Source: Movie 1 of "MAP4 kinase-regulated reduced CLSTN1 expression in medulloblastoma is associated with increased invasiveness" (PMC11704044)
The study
The authors examine the expression, location and function of CLSTN1, a neuronal transmembrane protein linked to kinesin-based vesicle transport, in cultured human medulloblastoma cells, and ask whether MAP4 kinases affect it.

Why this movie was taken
It is part of the basic description of the tagged protein in living cells. UW228 medulloblastoma cells stably overexpress CLSTN1 fused to mNeonGreen (CLSTN1-mNG), shown in greyscale; brighter means more tagged protein. Single panel, several cells with differing brightness. Confocal imaging, 63x objective, one frame every 30 s, clock from 0 to 630 s, 22 frames. Scale bar 20 µm. The methods mention 24 h of solvent (DMSO) or a MAP4 kinase inhibitor before imaging; which applies here is not stated.

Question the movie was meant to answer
Where is the tagged CLSTN1 within living cells, and how, if at all, does its distribution change over about ten minutes?

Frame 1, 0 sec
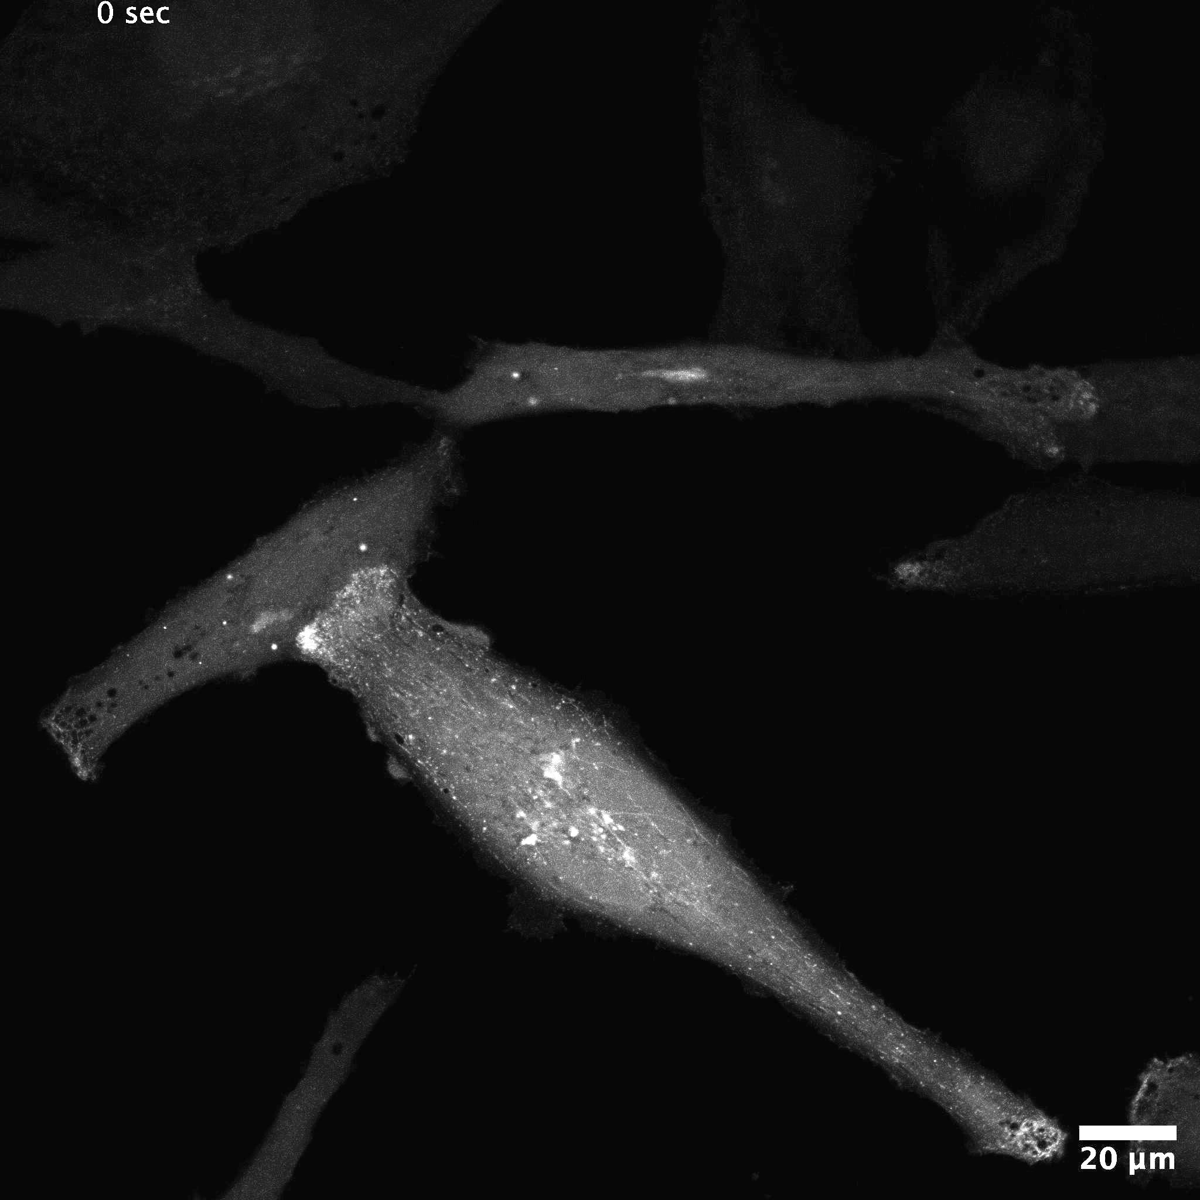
CLSTN1 is a single-pass membrane protein, so these medulloblastoma cells should make it in the ER, process it in the Golgi and load it into vesicles and tubules. In neurons its cytoplasmic tail binds kinesin-1 light chain, coupling such carriers to microtubules for transport mostly toward plus ends. The movie asks where CLSTN1-mNG resides and whether its pools shift over ten minutes.

At the start, the brightest, spindle-shaped cell holds tagged protein in several pools. Irregular clusters near the cell centre are probably Golgi with nearby endosomes or lysosomes, though no organelle marker confirms this. Small puncta and thin, tubule-like threads line up with the cell's long axis, as expected of carriers on microtubules, but one frame cannot show movement. Protein is also concentrated at both extremities: densely packed puncta at the broad end meeting a neighbour, and a mesh around dark vacuole-like spaces at the narrow tip. Delivery outrunning removal could produce this, as could local endocytosis or folded membrane. The diffuse signal may be ER, surface membrane or released tag.

Dimmer cells repeat parts of the pattern, with a compact central patch or enriched tips, so tip enrichment is not confined to the highest expresser, although overexpression may exaggerate the pools.

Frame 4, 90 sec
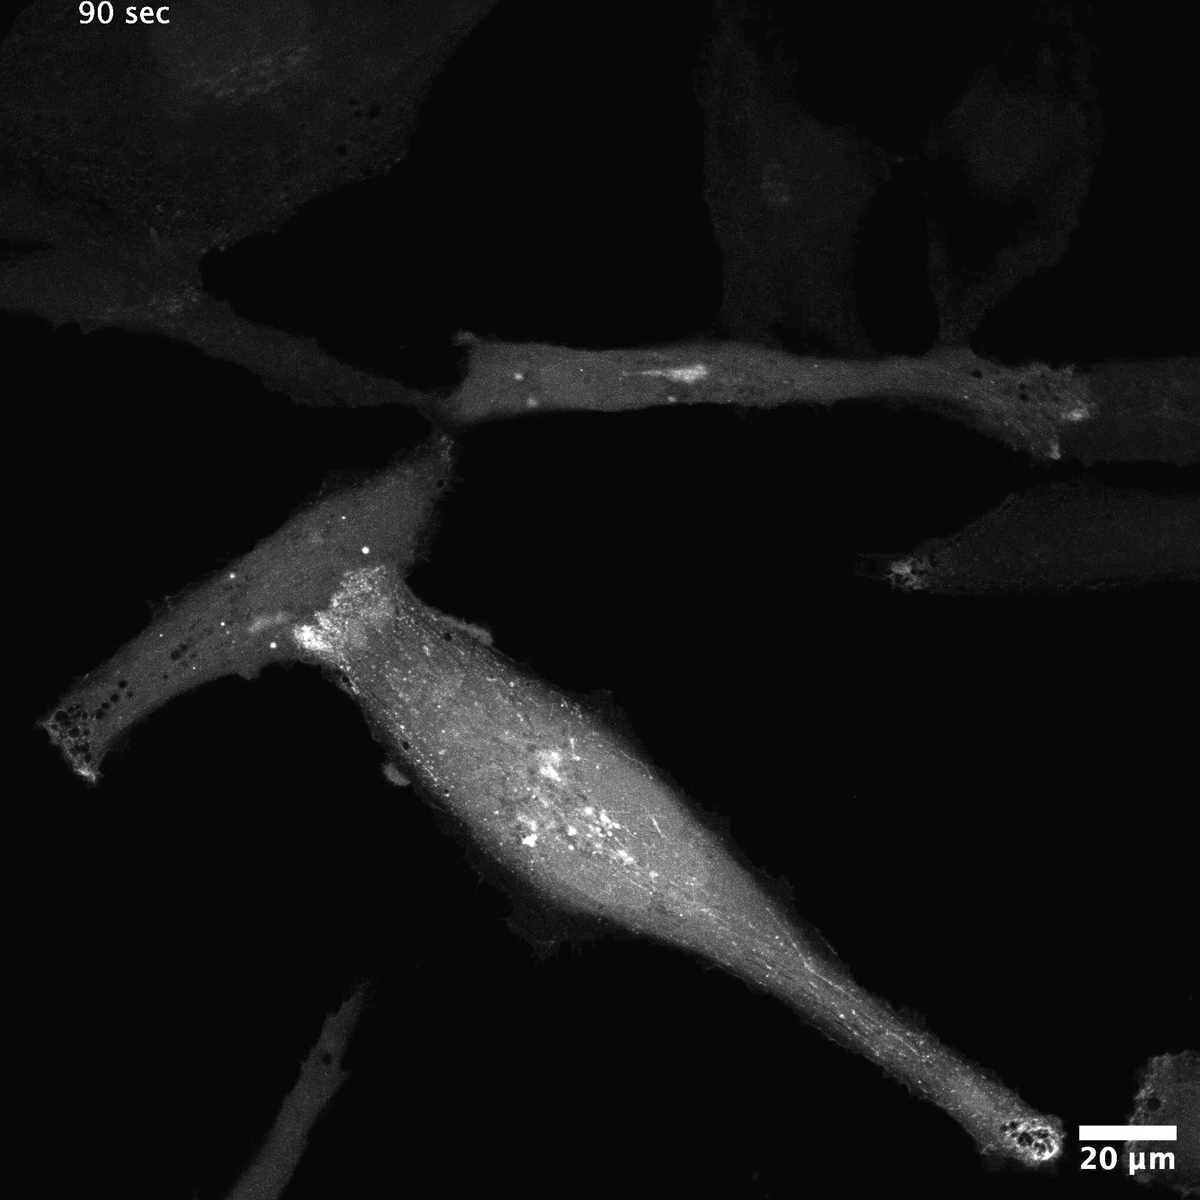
The brightest cell sends a CLSTN1-mNG tubule outward from its central clusters into the narrow process, while the clusters themselves stay largely in place. The thread starts at the clusters, curves over the evenly lit area that is probably the nucleus, and spans about 35 µm by 30 s. Its cluster side then fades, and by 90 s only a stretch in the neck of the process remains. The visible ends advance at roughly 0.5-1 µm/s, as expected of a microtubule motor; in neurons, APP, which is loaded onto calsyntenin-1 vesicles, moves outward at 1.6 µm/s on average (PMC6896704). With 30 s between frames, though, I cannot exclude replacement by another tubule or a focus change. A short rod lingers near the clusters, so not all carriers move at once.

The end pools persist but are remodelled: dense patches at the broad end spread, and vacuole-like spaces at the narrow tip and in the dimmer neighbour's end become more distinct, perhaps through local membrane uptake or fusion. No net shift of protein toward the tips is evident. A dim cell below draws in its blunt end, which narrows from about 10 µm to a point, so these cells also change shape on this timescale.

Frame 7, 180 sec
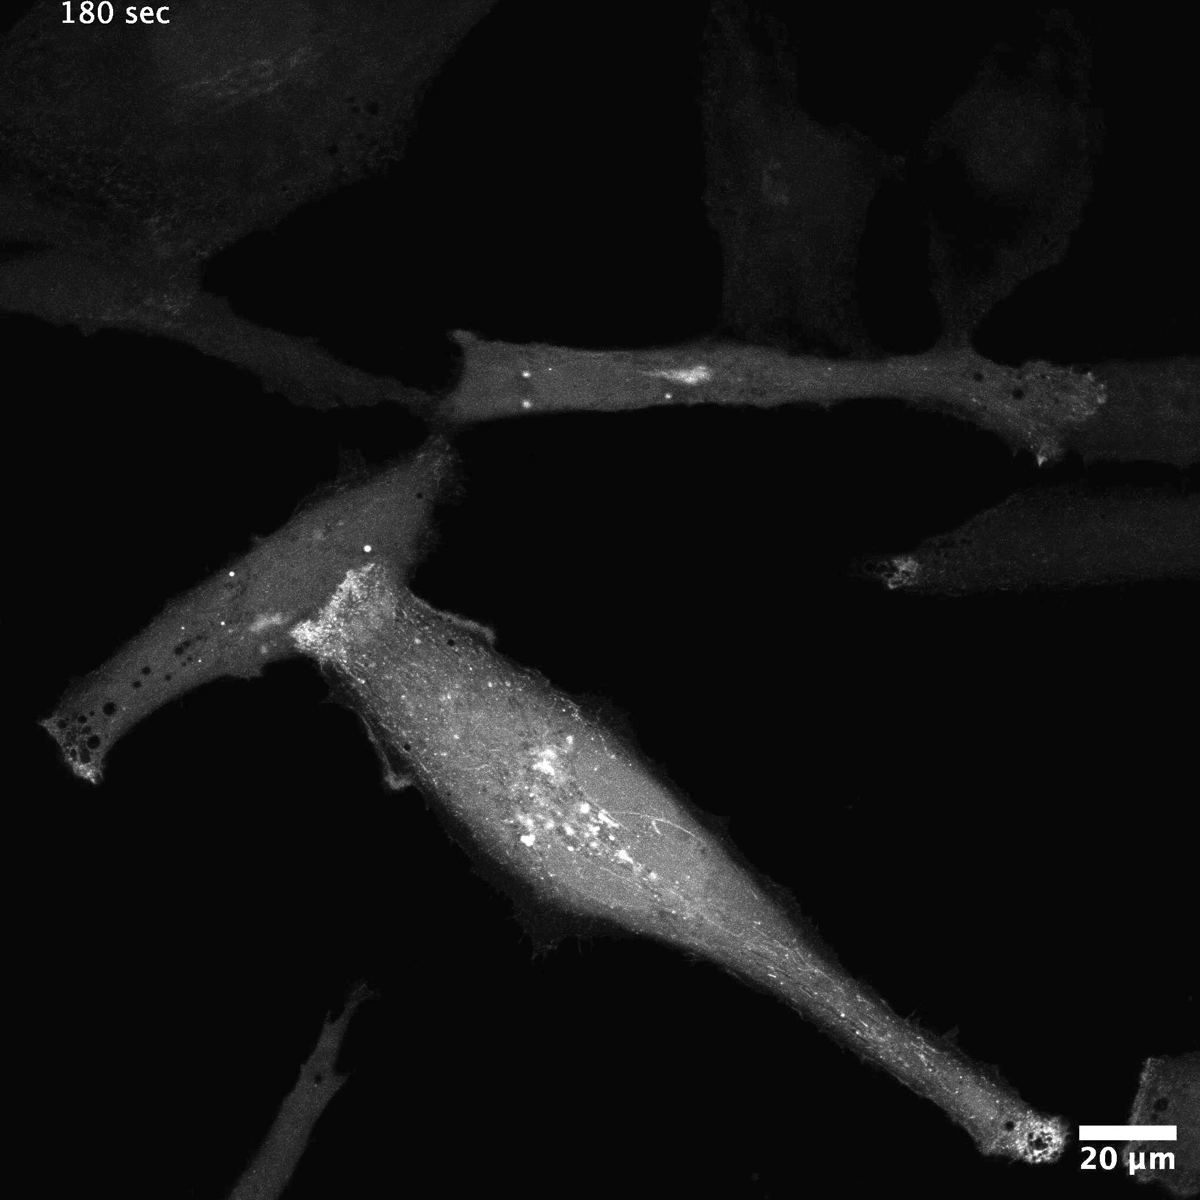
The central CLSTN1-mNG clusters now feed a second long tubule along the track the first one took: a thread between a cluster and the lingering short rod lengthens over about a minute into a curved tubule about 20 µm long, passing over or under the probable nucleus. Motor pulling along a lasting microtubule or microtubule bundle would explain the reuse of the track and the growth, though a tubule settling into focus could contribute. The clusters themselves stay put, so they behave as a lasting source or sorting pool.

The end pools are redistributed locally. At the broad end, the dense corner patch spreads into a granular band along the edge. The narrow tip's large spaces give way to a finer mesh, and a close pair of vacuoles behind it becomes one larger one. In the dimmer neighbour, a short row of vacuoles likewise gives way to a single larger one within 30 s, and its end then holds fewer, larger vacuoles, so fusion is likely in both cells. The elongated upper cell's tip patches disperse into puncta as its edge advances slightly.

A thin labelled membrane fold also spreads along the bright cell's flank, supporting a cell-surface pool, though cytosolic tag inside could contribute.

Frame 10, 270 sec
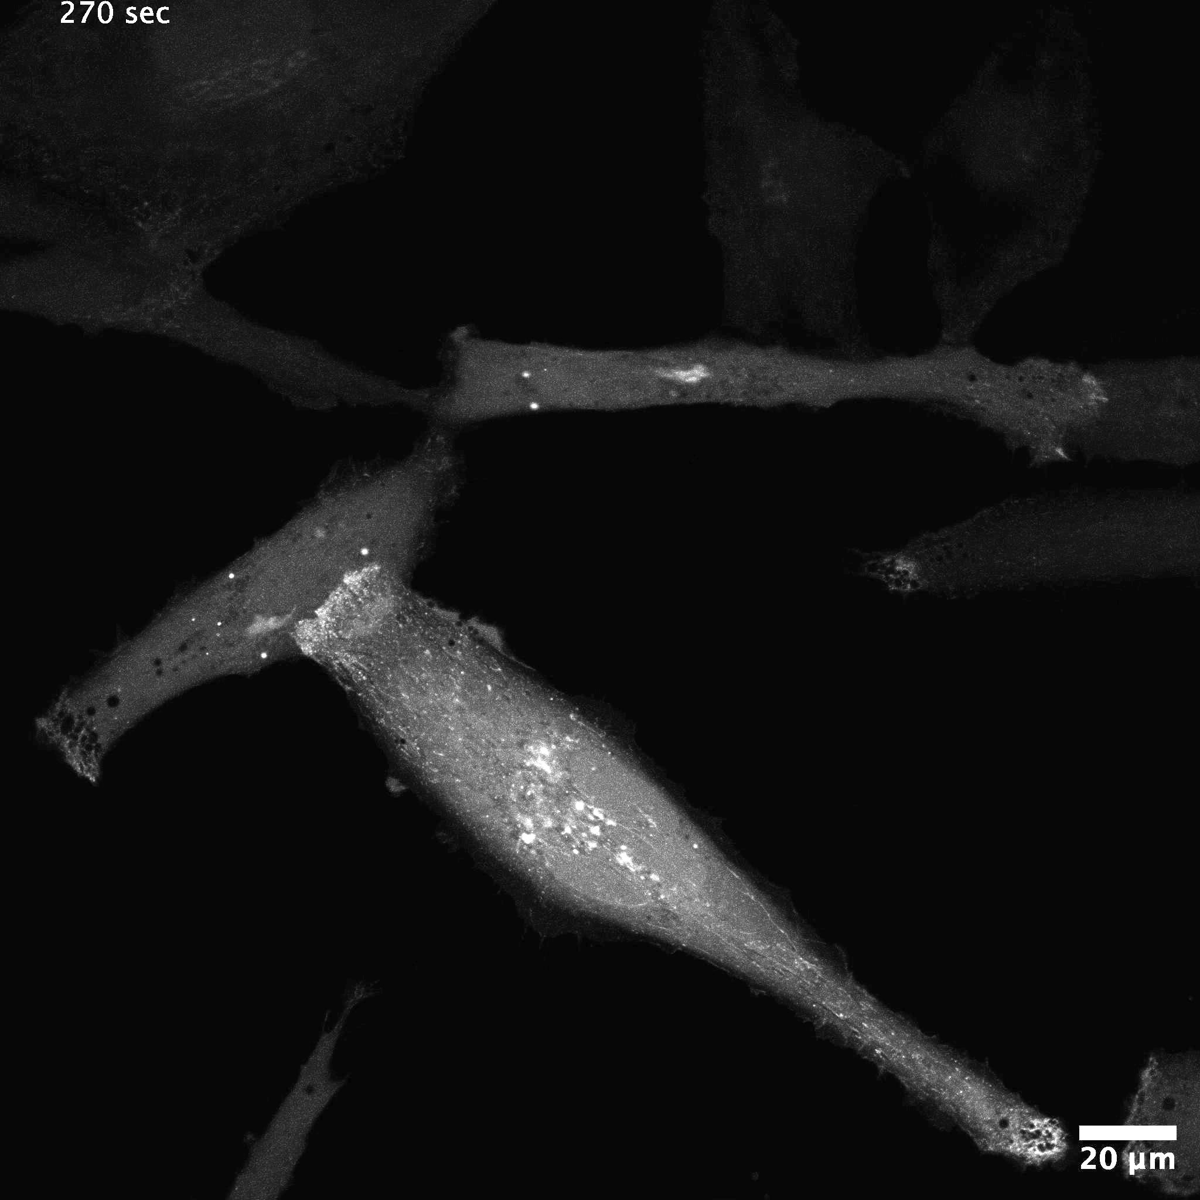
The second long CLSTN1-mNG tubule leaves the central clusters and moves toward the narrow process. Its cluster-side link fades first; then the bright stretch shifts along its curved track, clearing the probable nucleus by 240 s and lying near the entrance to the process by 270 s, where it looks fainter and beaded. From 210 s its front advances about 13 µm per 30 s, roughly 0.4 µm/s, and its rear follows at about 0.3 µm/s. Repeated outward displacement at both ends favours release and motor-driven transport over a simple tilt out of focus, although fission itself is not resolved and identity between frames is inferred. The source and the short rod stay behind.

The end pools keep being remodelled locally. The narrow tip reopens into a mesh around distinct spaces, and the dimmer neighbour's tip becomes a brighter-walled honeycomb with many spaces, so new membrane uptake or folding probably runs alongside fusion. The elongated upper cell regathers protein at its outer edge after the earlier dispersal, while the dim cell below keeps thinning its end into a slender process.

The bright cell's surface folds also turn over: one flank's fold shrinks to a remnant while the opposite one reshapes, typical of actin-driven ruffling.

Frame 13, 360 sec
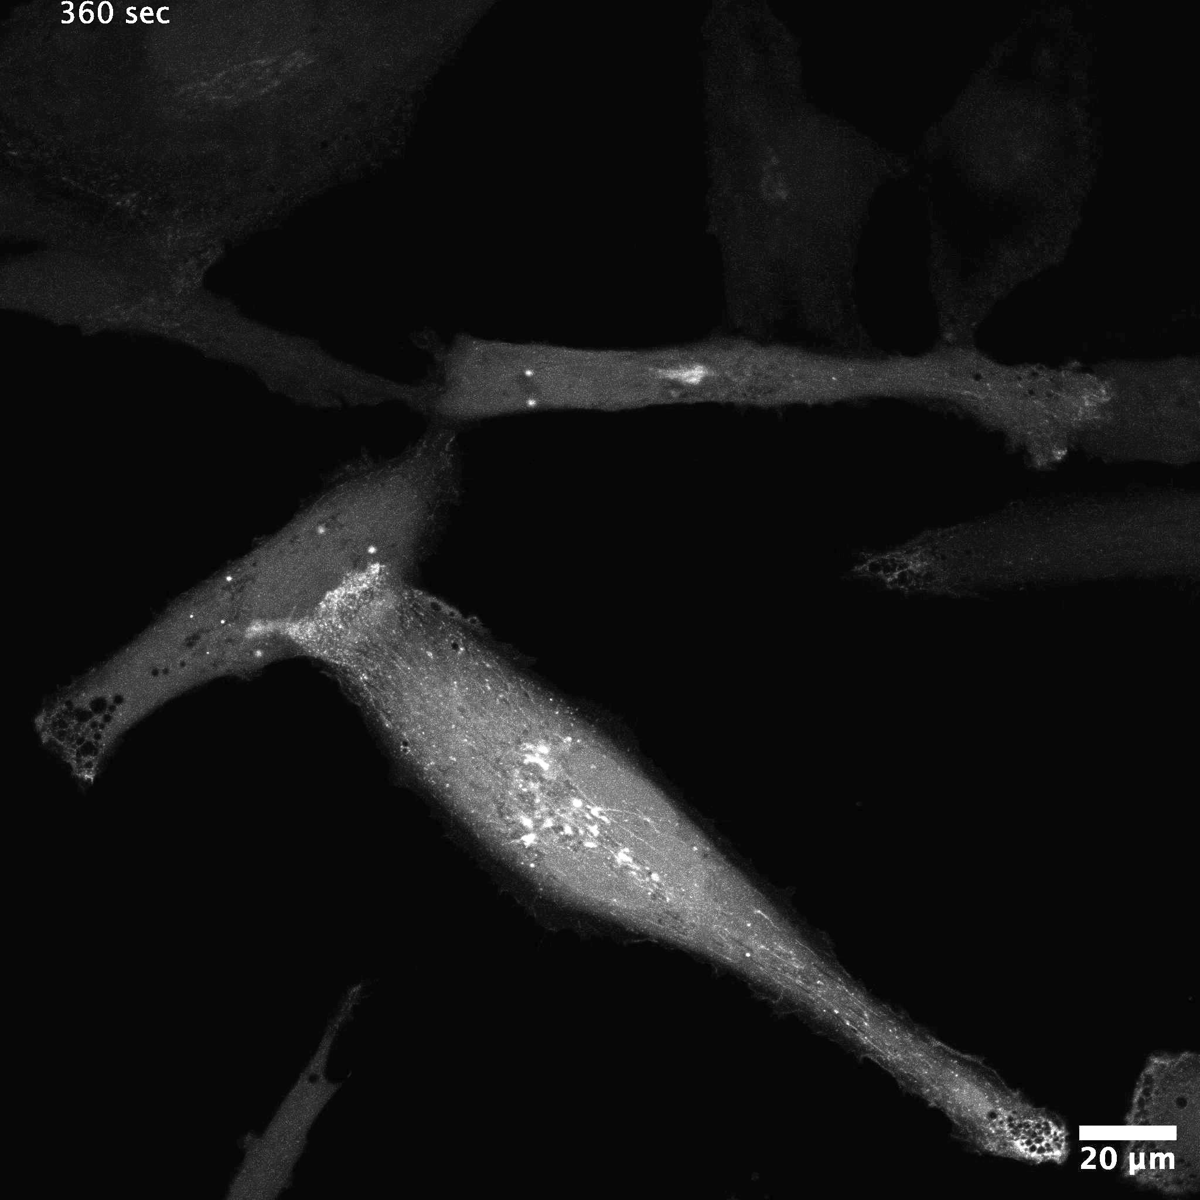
The released CLSTN1-mNG tubule reaches the entrance of the narrow process and then appears to stall: by 300 s a thread lies there, and its rear part remains as a short rod almost in place to 360 s. Travel along one track is therefore probably interrupted by pauses. Behind it, fresh thin threads run from the central clusters over the probable nucleus, supporting repeated tubule formation from a lasting source.

The vacuole-like spaces near the cell ends now look like macropinosomes, large fluid-filled compartments pinched from surface ruffles. The bright cell's flank fold thins over 90 s to a strip lined with dark spaces, and small vacuoles lie just inside both flanks, so CLSTN1-mNG probably enters with the ruffle membrane. Closure itself is not resolved, and no fluid tracer confirms uptake. The dimmer neighbour's tip gains several large, round spaces, which come to lie at its inner side while a fine honeycomb remains behind the edge. Small vacuoles forming at the edge and fusing as they move inward would give this order.

At the broad end, the dense corner loosens into a granular band. The neighbour's compact patch now extends to meet that corner, but overlapping cells could explain this without any transfer between them.

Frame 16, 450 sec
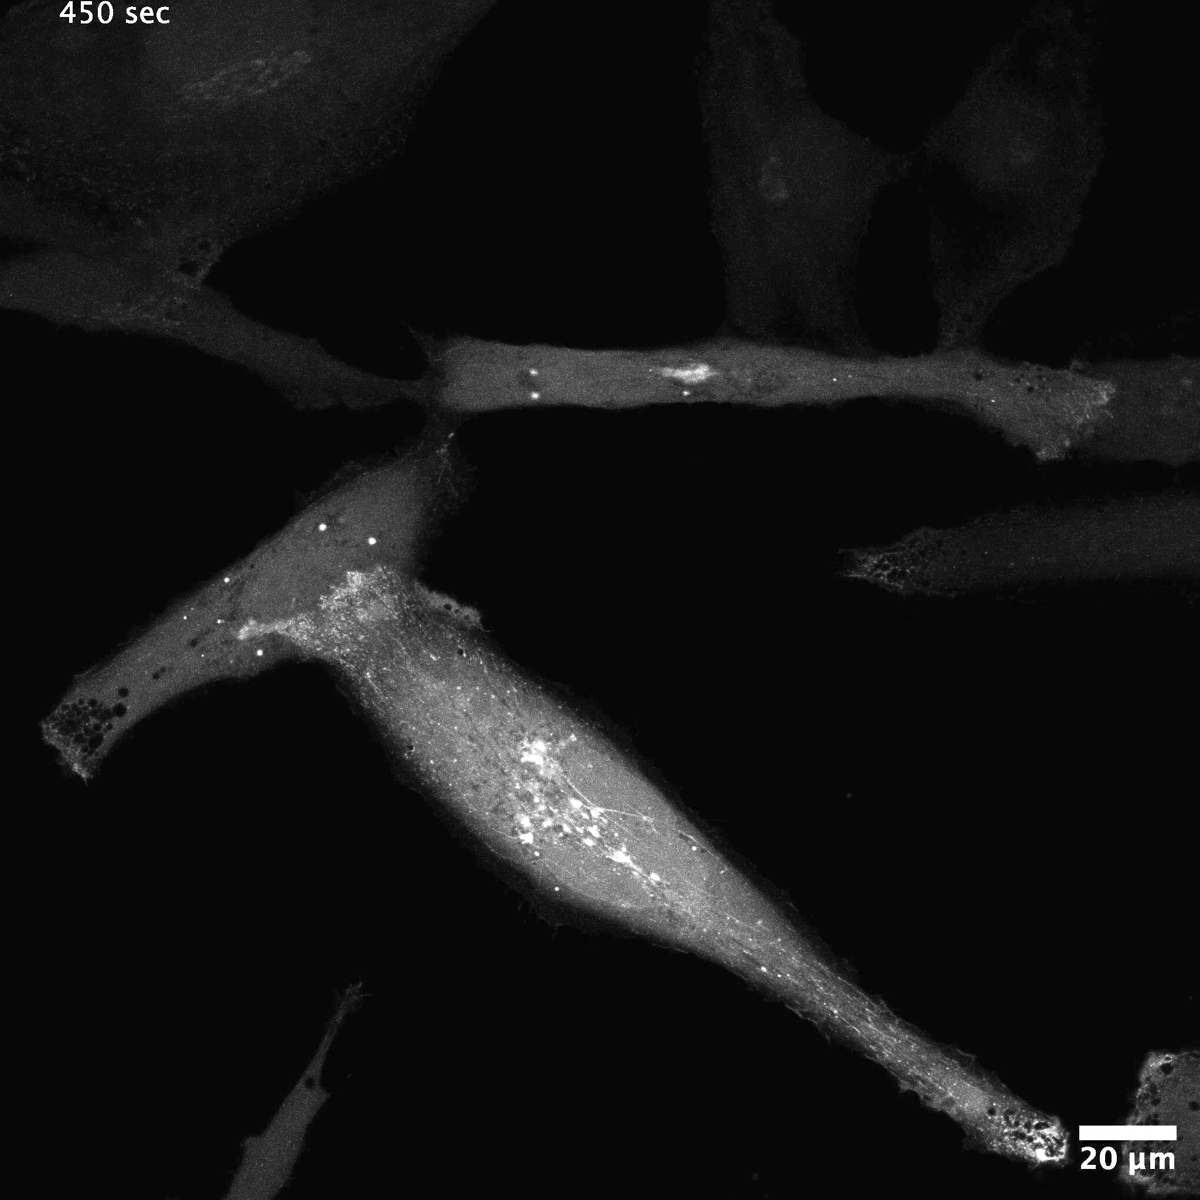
The central clusters again carry a long CLSTN1-mNG tubule: within about a minute, the faint threads over the probable nucleus give way to a brighter, continuous one that runs from the upper cluster past a neighbouring one, with a separate piece further along the same track toward the narrow process. The clusters barely move, so this third episode strengthens the idea of a lasting source and a lasting track, though a shift in focus could contribute. Unlike the first two, this tubule keeps its link to the clusters. The dimmer neighbour's round, bright puncta stay nearly fixed, unlike the threads; they are probably endosomes or lysosomes.

The bright cell's thinned flank fold spreads outward again, still holding dark spaces, so ruffling restarts at the same site. New vacuole-like spaces appear at the large dim cell's edge, while the neighbour's tip returns to a finer mesh with a few large vacuoles. This fits continuing uptake and remodelling rather than one-way fusion. At the broad end, dense protein loosens into scattered puncta, again a local rearrangement without clear net transfer along the cell.

